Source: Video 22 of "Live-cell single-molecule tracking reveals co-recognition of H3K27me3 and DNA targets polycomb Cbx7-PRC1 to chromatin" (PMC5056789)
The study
The authors track single Cbx proteins (Cbx2, 4, 6, 7 and 8, subunits of the Polycomb complex PRC1) in living mouse embryonic stem cells, and test whether the histone mark H3K27me3, deposited by the complex PRC2, matters for their binding to chromatin.

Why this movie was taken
It is the add-back control for the Ezh2 knockout; Ezh2 is the catalytic subunit of PRC2. Ezh2 knockout cells stably express YFP-Ezh2 together with HaloTag-Cbx8 at a low basal level. HaloTag-Cbx8 is sparsely labelled with the dye JF549 (displayed in green; the filters are set for JF549, so the green is not meant to show YFP). Spots are taken as single labelled molecules. Single panel, inclined (HILO) illumination, a 2D view of 3D motion. 300 frames, 30 ms each without gaps, clock 0 to 8970 ms. Scale bar 2 µm. No nuclear outline is drawn.

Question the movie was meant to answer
How do individual Cbx8 molecules move when Ezh2 is put back into knockout cells, and what share are nearly immobile, slowly moving or fast?

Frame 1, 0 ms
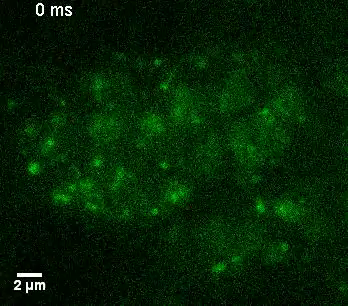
Cbx8 is one of the interchangeable Cbx subunits of canonical PRC1, the complex linked to chromatin compaction at silenced developmental genes; in embryonic stem cells most H2A ubiquitination comes instead from variant PRC1 complexes without Cbx proteins (PMC6561741). Its chromodomain binds H3K27me3, the mark PRC2 deposits through Ezh2, only weakly, and also binds DNA (PMC6411926); other PRC1 subunits may help hold it on chromatin. These knockout cells have YFP-Ezh2 put back, so the movie probes how Cbx8 divides its time between binding and searching once PRC2 activity should be restored; neither Ezh2 nor the mark is visible here.

At this moment, sparsely labelled Cbx8 appears in at least two forms. Compact spots are candidates for chromatin-bound molecules, which would shift little during a 30 ms exposure. Fainter, broad patches fit molecules moving during the exposure: at a few µm²/s, typical of free nuclear proteins, one would travel over half a micrometre. Molecules out of focus would look the same, and the widest bright patches may hold several molecules. The signal spans more than 20 µm, wider than a typical stem cell nucleus, so it probably comes from neighbouring nuclei in a colony. One frame cannot separate bound from mobile molecules; persistence in place will.

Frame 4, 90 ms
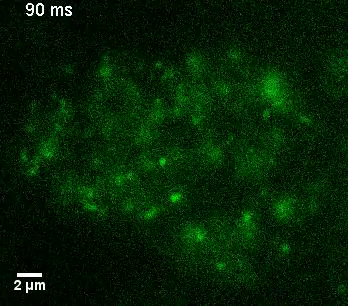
Over 90 ms Cbx8 sorts into molecules that stay put and molecules that keep searching. A few compact spots hold their place in all four consecutive exposures, wandering no more than about 0.3 µm, while a freely diffusing nuclear protein would usually cover around a micrometre in that time. These are probably Cbx8 held on chromatin, with the small wander reflecting chromatin motion and localisation error. This supports the earlier reading of compact spots as bound, but cannot say whether H3K27me3, DNA or PRC1 partners hold them, nor for how long.

Other compact spots and broad patches last only one exposure, as expected for Cbx8 diffusing through the illuminated layer. Bleaching or blinking could explain a loss, but new appearances favour molecules moving in. One bright spot shifts about 0.4–0.5 µm per exposure, suggesting slower movement, though a close neighbour could have been swapped for it. Blur does not always mean mobility: one broad patch stays in place throughout and sharpens briefly, so it may be bound Cbx8 near the edge of focus or several molecules together.

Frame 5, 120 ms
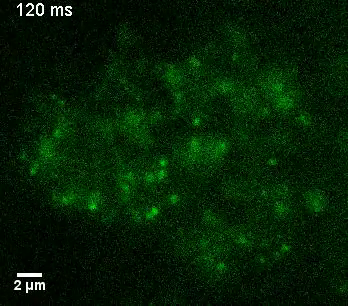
Cbx8 keeps its two behaviours in this fifth exposure: a small held set stays put while the searching pool turns over almost completely. Several compact molecules, including two near the lower edge of the labelled region and one near its centre, stay within about 0.1–0.2 µm, which strengthens the case that they are on chromatin. A once faint, diffuse spot above the centre sharpens in place, so it may be bound Cbx8 moving into focus or a mobile molecule that has slowed.

Two compact spots appear within about 1–1.5 µm of the central held molecule. They could be new binding events or Cbx8 passing through; only persistence will decide. Elsewhere bright spots vanish and broad patches form, one about 2.7 µm from a fading patch. Covering that in 30 ms would need unusually fast diffusion for a nuclear protein, so it is probably a different molecule arriving from another depth. Recruitment by H3K27me3 remains untested here.

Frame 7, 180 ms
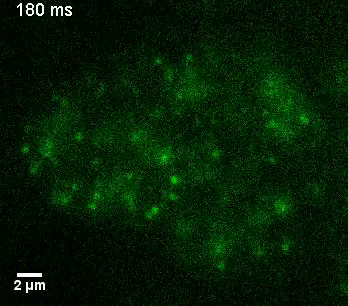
Cbx8's held fraction keeps its grip for another 60 ms, though individual molecules flicker. Several compact molecules along the lower edge stay within about 0.2 µm, as expected on chromatin; one forms a short rod with two peaks about 0.6 µm apart, perhaps two bound molecules side by side. Another nearly disappears for one exposure and returns to the same place, so a brief loss need not mean release: blinking or movement in depth could explain it.

The molecule that sharpened above the centre dims in place and is barely above background at 180 ms; one weak exposure cannot tell dissociation, bleaching and loss of focus from a passing gap. The compact trio near the centre breaks up, so the two newcomers probably were not lasting binding events. About 1 µm away, a spot appears and holds for two exposures: a new binding candidate, whether it came from the trio or from another depth. The broad central patch disperses, as expected for searching Cbx8.

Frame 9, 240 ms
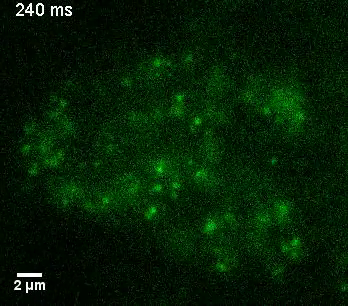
Cbx8 keeps a held set through another 60 ms, while new molecules settle beside it and others move on. Two molecules at the far left edge stay in place. The short rod on the lower edge dims for one exposure, then returns where it was. If it is two molecules, dimming together suggests shared chromatin carrying both briefly out of focus, since independent blinking would rarely coincide. A spot lower in the colony also vanishes and reappears in place, so gaps overstate unbinding.

The molecule above the centre, almost lost at 180 ms, is bright again at 210 and 240 ms within about 0.1 µm of its old place, so it most likely stayed bound through a blink or a small depth change; quick replacement is less likely. A neighbour joins a held spot at the lower right, a new binding candidate. The bright central molecule seems to blur, then sharpen about 1 µm away. If it is the same molecule, it moved at a few µm²/s before slowing; replacement is equally possible. Several other newcomers have only one exposure, too few to call bound.

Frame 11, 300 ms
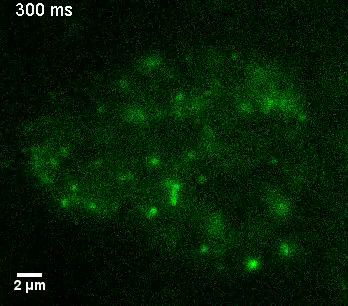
Cbx8's held set loses members over these 60 ms, while part of it persists near the centre. The molecule above the centre, visible in place for most of 0–270 ms, is gone by 300 ms. The short rod on the lower edge dims for one exposure and returns in place, as it did around 210 ms. A repeat favours shared chromatin drifting in depth, and again argues against reading gaps as release. The two far-left molecules blur into a patch, and the lower-right pair leaves one compact spot, so its newcomer was probably brief. Release, bleaching and loss of focus all remain possible.

Just below the centre, two spots about 0.8 µm apart hold place, then brighten into a streak about 1.5 µm long. A single diffusing molecule would spread its light and dim, so this is probably several Cbx8 molecules close together, perhaps including a neighbour that approached over two exposures. The central bright molecule shifts 0.3, then 0.5 µm, consistent with slow movement. Lower down, a compact molecule disperses, while the brightest spot sharpens where only haze lay before; one exposure cannot show binding.

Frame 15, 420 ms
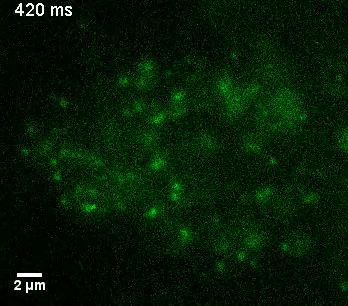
Cbx8's held set comes through another 120 ms, with gaps that again do not mean release. Just below the centre, the streak resolves into two molecules about 0.8 µm apart, blurs into haze at 360 ms, then returns with the same spacing; the extra light was probably a passing neighbour. The bright lower spot also dims at 360 ms, but the lower-edge rod and the central molecule stay compact and bright in that same exposure. The fading is therefore local to those sites, by blinking or small depth movements of their chromatin, rather than a shift of the whole cell or focus.

The central molecule shifts about 0.5 µm while dimming, then stays within about 0.3 µm until 420 ms, as expected if slow Cbx8 became held or confined. A new binding candidate above it lasts three exposures. The bright lower molecule holds for two, reappears roughly 0.4 µm away at 390 ms, and is gone by 420 ms through motion, bleaching or replacement. Elsewhere, broad patches keep changing, consistent with searching Cbx8.

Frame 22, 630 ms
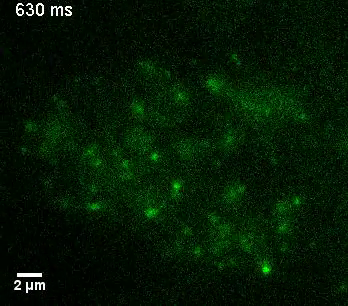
Cbx8's held set outlasts another 210 ms, when a freely diffusing molecule would usually have moved over a micrometre. The compact molecule below and left of the central pair, at the place of the earlier lower-edge rod, stays within about 0.2 µm, strong evidence of chromatin binding. The pair keeps its 0.8 µm spacing, but its members brighten unequally, as two separate molecules would. The pair fades at 480 ms while the molecule below stays bright, and a second lower-edge molecule further left dims at 570 ms while the pair is bright. Such unlinked gaps favour local depth motion or blinking.

The central spot splits into two peaks at 450–480 ms, then is compact again at the upper one by 630 ms, so probably a second Cbx8 visited. Above it, one site dims and returns within 0.2 µm, through one held molecule or rebinding. A neighbour stays within about 0.4 µm from 540 ms, a new binding candidate; a broader one beside it is gone by 630 ms. The brilliant spot at the lower right has just arrived.

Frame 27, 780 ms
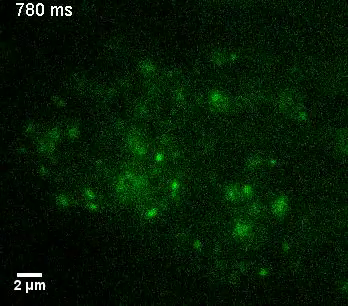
Cbx8's held set now has survived 780 ms at its best sites, far longer than a searching molecule would stay in view. The pair near the centre fades at 660 ms, then returns in place and keeps its spacing; the molecule below it also stays. Their long residence points to chromatin, though repeated replacement at one site could look similar.

Cbx8 also seems to be captured. The lower-right newcomer shifts about 0.4 µm by 660 ms, then stays within about 0.2 µm through 780 ms: probably slowing, then binding. Right of the pair, a broad patch resolves into two spots; the left holds within about 0.2 µm while the right wanders up to 0.5 µm, so the patch probably hid two molecules. At the second lower-edge site, a faint neighbour about 1 µm away brightens for the last three exposures.

The spot above the pair splits again at 690–720 ms, which makes my single-visitor reading less certain. The large upper-right haze disperses by 720 ms, consistent with searching Cbx8.

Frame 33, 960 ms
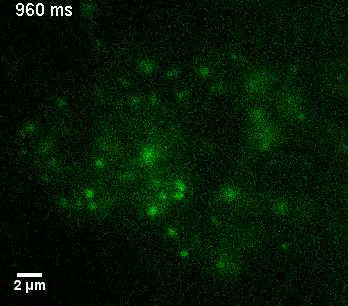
Cbx8's held set endures another 180 ms, while molecules around it come and go. The molecule below and left of the central pair stays within about 0.2 µm, with neighbours lighting up within 1–2 µm. On the lower edge, two molecules about 1 µm apart both persist, the second now bright for some 250 ms, so it too is probably bound.

The central pair breaks up: its lower member remains, but the upper one is lost by 840 ms, a second peak appears beside the survivor at 900–930 ms, then an arc forms by 960 ms. Repeated Cbx8 visits to a small chromatin neighbourhood would fit, as would local motion bringing molecules into focus.

A compact lower-right molecule, at its site since about 630 ms, holds within about 0.1 µm through 930 ms, then vanishes in one exposure, by bleaching, blinking or release. The spot above the pair dims sharply at 810 ms and is gone by 840 ms. At 840 ms a streak about 2 µm long appears for one exposure: more than usual for one diffusing molecule, so possibly several mobile Cbx8.

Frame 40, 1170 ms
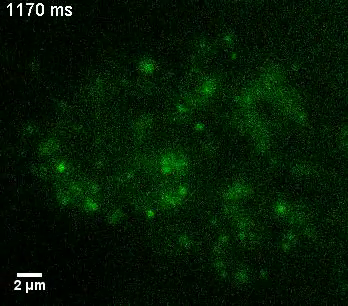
Cbx8's held set carries on through another 210 ms, but neighbours bound close together come apart independently. On the lower edge, one molecule stays within about 0.2 µm while its partner 1 µm away is gone by 1080 ms, so the partner's stay was limited, through release or bleaching. The molecule below and left of the centre fades at 1110 ms and returns within about 0.3 µm, as does one at the right around 1140 ms. A broad upper patch also stays put and finally sharpens, strengthening the view that some blurred Cbx8 is bound but out of focus.

Around the centre, a chain over 3 µm long at 1020 ms becomes separate spots that rearrange, fitting several mobile or briefly bound Cbx8 molecules. In the lower right nuclear region, the site that emptied at 960 ms lights up again within about 0.1 µm from 1050 to 1140 ms, then almost fades. The exact return favours one bound molecule that blinked or left focus for about 100 ms, though rebinding at the same site would look alike. At the upper right, one spot apparently steps 0.5–0.7 µm per exposure, as expected for searching at a few µm²/s, before wide haze replaces it.

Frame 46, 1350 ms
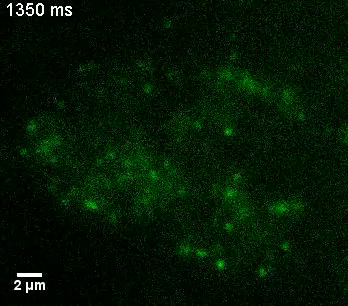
Cbx8's held set survives another 180 ms at the margins, while the crowded centre loosens. At the upper right, a dim molecule stays within about 0.1 µm in every exposure, even as the haze beside it reshapes into a streak: probably chromatin-bound Cbx8 next to searching molecules. The molecule at the right and the lower-edge one also hold, the latter dimming at 1290 ms and then recovering. At the bottom right, the lower-right molecule brightens again at 1200 ms and keeps its place through 1350 ms, dipping at 1230: with gaps, it has held one site since about 630 ms.

Right of centre, a site that has held Cbx8 since about 900 ms sharpens into a compact molecule by 1230 ms, so entry into focus fits better than fresh capture. Neighbours join it in an arc at 1290 ms; the site is nearly lost at 1320 ms and occupied again at 1350 ms, by the same molecule or a replacement. The long-held molecule below and left of centre fades and is no longer clear by 1350 ms, through release, bleaching or another temporary gap. The bright central patches spread into haze, suggesting much of that light came from mobile or briefly bound Cbx8.

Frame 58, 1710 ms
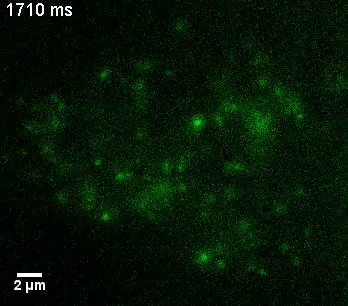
Cbx8 remains held at several sites for another 360 ms, during which a searching molecule would usually cross well over a micrometre. The dim upper-right molecule and the one at the bottom right stay within about 0.1 µm, and a faint molecule in the left nuclear region stays within about 0.2 µm: all three are probably bound to chromatin. The molecule below and left of centre, unclear at 1350 ms, is back in place from 1380 ms.

The site right of centre keeps its place within about 0.2 µm until 1650 ms, gains a neighbour about 1 µm away, then almost vanishes by 1710 ms through release, bleaching or a temporary gap. The lower-edge molecule, held since the start, is lost after 1530 ms. A neighbour about 1 µm from it, seen beside it from about 1470 ms, stays to 1710 ms; since both were visible together, the neighbour is a separate molecule rather than the first one having hopped.

Above the centre, a dim spot brightens and wanders up to about 0.7 µm, resolving into a chain of peaks at 1530 ms before becoming compact again. That suggests several Cbx8 molecules visiting one neighbourhood, or slow confined motion, rather than one firmly bound molecule.

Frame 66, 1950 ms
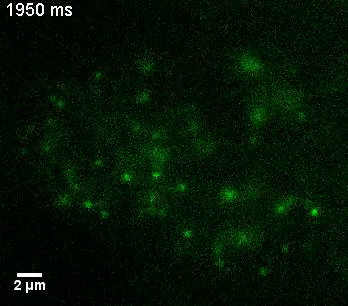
Cbx8's held set outlasts another 240 ms. The dim upper-right molecule, the faint left one and the one at the bottom right all stay within about 0.2 µm; the last has now kept its place for some 1.3 s despite a few gaps, strong evidence of chromatin binding.

Cbx8 also gains a likely binder: a compact molecule appears at the far right by 1800 ms and stays within about 0.1 µm through 1950 ms. A searching molecule would usually have left, so it probably bound on or soon before arriving in focus.

Other stays end. The molecule below and left of centre, followed from the start, is last clear at 1860 ms and almost gone by 1950 ms, after nearly 1.9 s. Near the bottom, a bright spot is replaced by one about 0.8 µm away that holds from 1800 to 1860 ms and is then lost. Release, bleaching and loss of focus could each explain these. The compact spot above the centre becomes a streak over 3 µm long at 1740 ms, reappears compact about 1.4 µm from its old place, then disperses by 1920 ms. That favours several mobile or briefly bound molecules over one firmly held Cbx8.

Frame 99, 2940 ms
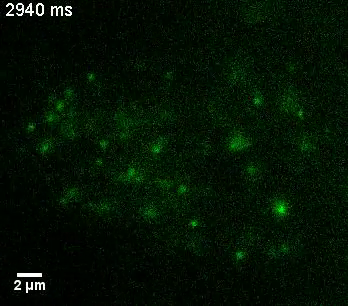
Cbx8's held set lasts another second, so its best binding sites now look stable on the scale of seconds rather than fractions of one. The dim upper-right molecule and the faint left one are still within about 0.2 µm; the former has kept its place, with brief gaps, for about 2.8 s. A molecule just below and right of the centre also holds, fading once near 2760 ms, and a bright one near the centre has stayed in place since about 2 s. Over longer intervals, replacement at one site becomes harder to exclude.

Binding also turns over. The bottom-right molecule, in place since about 630 ms, is last seen at 1980 ms. The far-right molecule I called a likely binder is about 1 µm away at 2100 ms, or replaced, and gone by 2280 ms, so its stay was short. The site right of centre holds until about 2800 ms, then empties by release, bleaching or lost focus. Near the bottom, a newcomer holds from about 2400 to 2940 ms.

Further up on the same side, Cbx8 alternates between positions about 0.7 µm apart, suggesting two neighbouring molecules or confined movement.

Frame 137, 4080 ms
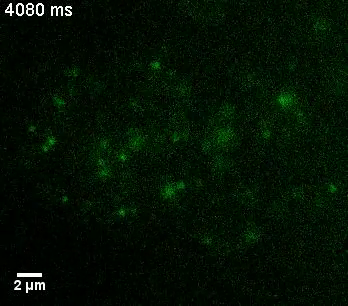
Cbx8's most durable sites stay occupied through another 1.1 s, while several shorter stays end. The faint left molecule remains within about 0.2 µm, and the dim upper-right one keeps its place throughout, despite bright haze beside it near 3840 ms: nearly 4 s in all. At the lower left, a molecule holds within about 0.2 µm, its site occupied since at least about 1 s. One at the far right stays within 0.1 µm from 3120 to 3510 ms, shifts about 0.6 µm in some 150 ms, then holds again to 4080 ms. That step fits release and recapture nearby, replacement, or a local jump of chromatin.

Other stays end. The bright lower-right molecule holds until 3540 ms and is gone by 3690. The bottom newcomer is last seen at 3930, extending its stay to about 1.5 s. Near the centre, a site held within about 0.2 µm since about 1950 ms empties after 3900. Release, bleaching and lost focus look alike here. A crowd of molecules beside it at 3510 ms has mostly dispersed by 3690, probably brief visitors.

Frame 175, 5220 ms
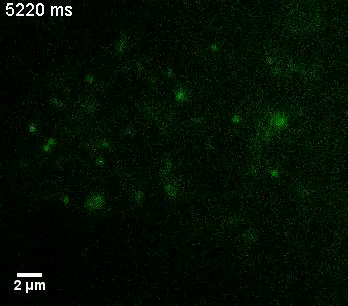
Cbx8 keeps a durable bound set through another 1.1 s, spread over the labelled region, while the crowded centre turns over. At the left edge a single molecule and a pair about 0.7 µm apart stay within roughly 0.2 µm, far longer than a searching molecule would stay put. The lower-left molecule also holds, taking its likely residence past 4 s. The dim upper-right molecule, by now about 5 s in place, and a site just below the centre stay too, so lasting stays are not confined to one side. A blurred lower-right spot stays equally still, probably bound Cbx8 out of focus.

The far-right molecule holds within about 0.2 µm until 4560 ms, lies about 0.8 µm away at 4650 ms, then is lost among other arrivals. A second abrupt step favours release and recapture, or replacement.

The central cluster merges, stretches and largely clears by 4830 ms, and broad patches appear and disperse nearby, as expected for searching or briefly bound Cbx8. Right of centre, a compact newcomer holds within 0.1 µm from 5040 to 5220 ms, a new binding candidate.

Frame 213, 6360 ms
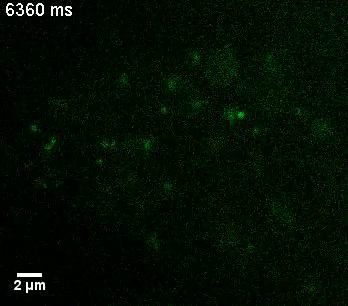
Cbx8 keeps its durable bound set through another 1.1 s. The single molecule and the pair at the left edge stay within about 0.2 µm throughout, and a site below the centre also stays occupied within about 0.3 µm, sometimes blurred. The dim upper-right molecule is still in place, now for over 6 s.

The binding candidate right of centre persists too, faint at times, creeping steadily about 0.5 µm while the left-edge molecules barely shift. That is far too slow for free Cbx8, so it probably rides locally moving chromatin. Neighbours appear within about 1 µm and are replaced, as expected for brief visits.

Other stays end: the lower-left molecule, at its site since at least about 1 s, is lost in one exposure after 5940 ms, and an upper one held since about 4700 ms is gone by 6180, through release, bleaching or lost focus. A sudden loss after so long fits one dye bleaching as well as one molecule leaving. The bright right patch spreads, becomes two spots at 5790 ms, then clears, fitting mobile or briefly bound Cbx8.

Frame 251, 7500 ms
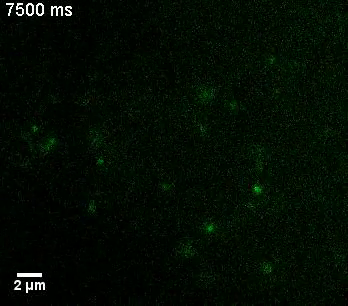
Cbx8's durable bound set still spans the labelled region, and new binding continues beside it. At the left edge, the single molecule and the nearby pair stay within about 0.2 µm, although the pair blurs at times. The single one has now been at its site for over 7 s and the pair's members for over 5 and over 3 s, so chromatin binding, possibly with replacement at the same site, is the best reading. A fainter molecule just inward, there since the start, stays equally still, as does one near the upper right margin, within about 0.3 µm. The site below the centre broadens, is unclear at 6750 ms, then returns in place.

Other stays end. The creeping candidate right of centre is gone by 6540 ms, about 1.4 s after it settled. The dim upper-right molecule holds until 7410 ms and is then lost in one exposure, after more than 7 s at one site, through release, bleaching or lost focus.

In the lower right, a newcomer holds within 0.1 µm from 7110 to 7500 ms: probably a new binding event. Its neighbour appears to shift about 0.8 µm, then is gone from that place by 7500 ms, as expected for a mobile or replaced molecule.

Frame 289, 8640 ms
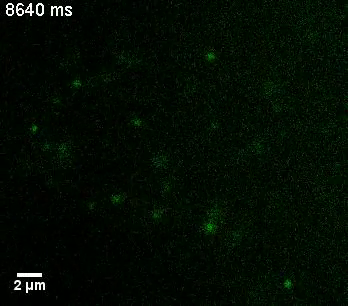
Cbx8's most durable sites stay occupied for another 1.1 s, but the bound set is slowly being replaced. The single left-edge molecule stays within about 0.2 µm, now for over 8 s, while the pair beside it loses its two-peaked form by 8250 ms and is faint by 8640. The fainter molecule just inward, in place since the start of the movie, holds until 8490 ms and is then lost, through release, bleaching or lost focus.

In the lower right of the labelled region, a bright site keeps its place within about 0.2 µm. It dims to a faint smear for one exposure at 8070 ms, when a brilliant spot appears about 2 µm away, and is bright again in place at 8100 ms. The quick recovery favours a blink or depth change of the bound Cbx8 while a different molecule arrived, over a jump and refilling.

Near the upper left, a faint molecule holds from 8070 ms and a brighter neighbour from 8460, both binding candidates. Beside the site below the centre, a multi-peaked cluster at 8460 ms is gone by 8640, as expected for brief visitors, while the site itself remains only dimly occupied.

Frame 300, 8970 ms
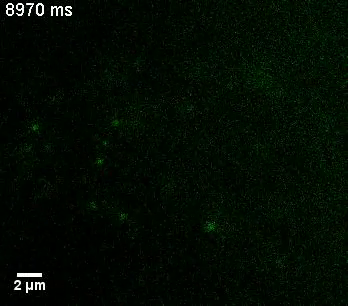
Cbx8 ends the movie as it began, split between a held minority and a searching pool. The left-edge molecule stays within about 0.2 µm, its site occupied for nearly the whole 9 s, and the bright lower-right site holds within about 0.1 µm, dimming at 8700 ms while haze beside it comes and goes. A left-side neighbour, faint at 8640, brightens in place at 8760, another sign that dimming need not mean release.

Inward from the left edge, the molecule lost after 8490 ms is back at 8760 ms within 0.1 µm of its old place and stays to the end. One molecule that was dark or out of focus for about a quarter of a second is the simplest reading; rebinding at the same site cannot be excluded. Above it, a molecule blurs at 8700 and sharpens 1.4 µm away by 8760, then creeps 0.4 µm and shifts 0.5 µm more: capture, then loose confinement, if it is one molecule. The brighter upper-left candidate is lost by 8760, a short stay, and spots at the lower right keep replacing each other, as searching Cbx8 would.

Whether restored H3K27me3 supports this binding needs comparison with knockout cells lacking YFP-Ezh2.

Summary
Cbx8, a PRC1 subunit, alternates between searching the nucleus and pausing on chromatin. By 90 ms the labelled molecules had separated into about ten that held position and many that moved or were replaced within an exposure. The most durable sites stayed occupied for most of the movie: one just inward from the left edge from 0 to 8490 ms and again from about 8750 ms, a left-edge one from the first few hundred milliseconds to 8970 ms, a dim upper-right one from about 100 to 7410 ms, and a lower-left one from at least 1 s to 5940 ms. Others lasted 1 to 3 s, such as the lower-edge site below and left of the centre (0 to about 1900 ms) and the bottom-right one (about 630 to 1980 ms). Many stays were tenths of a second. Gaps often ended with return to within 0.1 µm, so a lost spot is not proof of release. Some long stays ended within one exposure, as one bleaching dye or one departing molecule would. The searching haze, strong at 0–1170 ms, had largely faded by 8970 ms. Bleaching probably caused much of that loss, so it does not show that Cbx8 became more bound. Replacement at one site remains possible for the longest stays.

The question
The movie answers partly. With Ezh2 put back, Cbx8 shows a clear nearly immobile class, holding sites within about 0.2 µm for seconds, and a fast or rapidly replaced class, seen as shifting haze and one-exposure spots. A slow class is only suggested, by shifts of a few tenths of a micrometre per exposure and by confined wandering, and swapped neighbours could mimic it. Over the first 6 s, stays of at least 1 s make up roughly 30% of compact-spot sightings here. Scored the same way, the figure is about 6% in the Cbx8 movie of Ezh2 knockout cells (Video 18), 48% in wild type (Video 7) and 64% for histone H2A (Video 1). The order fits partial rescue of binding by Ezh2, but each is one movie with its own crowding, and these are not population shares: fast molecules blur and escape counting, so even a HaloTag-NLS movie (Video 2) gives about a third among its very few sightings. Shares need fitted displacement distributions from many cells, and a check that H3K27me3 has returned. In other cells, Cbx8's chromodomain binds both H3K27me3 and DNA, and some chromatin binding survives loss of methyl-lysine reading (PMC6411926), so the mark need not explain every stay.

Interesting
First, just below the centre, three long stays lie within about 1.5 µm of one another: from 0 to about 1.1 s, about 1.3 to 4 s, and about 2 to 8.5 s. This could be a Polycomb-rich neighbourhood that keeps or repeatedly receives Cbx8, or simply crowding or a favourable focal depth. Confidence is low to moderate. Imaging sparse Cbx8 together with labelled Ring1b would test it.

Second, some sites go dark for about 0.1–0.25 s and light again within 0.1 µm: above the centre at 180 ms, the bottom right at 960–1020 ms, and inward from the left edge at 8520–8700 ms. Blinking or depth motion of one bound molecule is likeliest; fast rebinding at a preferred site is possible. Confidence in simple gaps is moderate. The same analysis of a histone control would give the gap rate expected without rebinding.

Third, stays range from tenths of a second to over 7 s, which could mean weak sampling beside stable PRC1 binding; tracking of Cbx7 in stem cells also finds a stably bound fraction whose binding time is limited by bleaching (PMC7873255). Confidence is moderate that stays differ, low that two binding modes exist, because bleaching and lost focus shorten stays. Time-lapse imaging with dark intervals, bleaching correction using a histone control, and a chromodomain mutant would separate these.

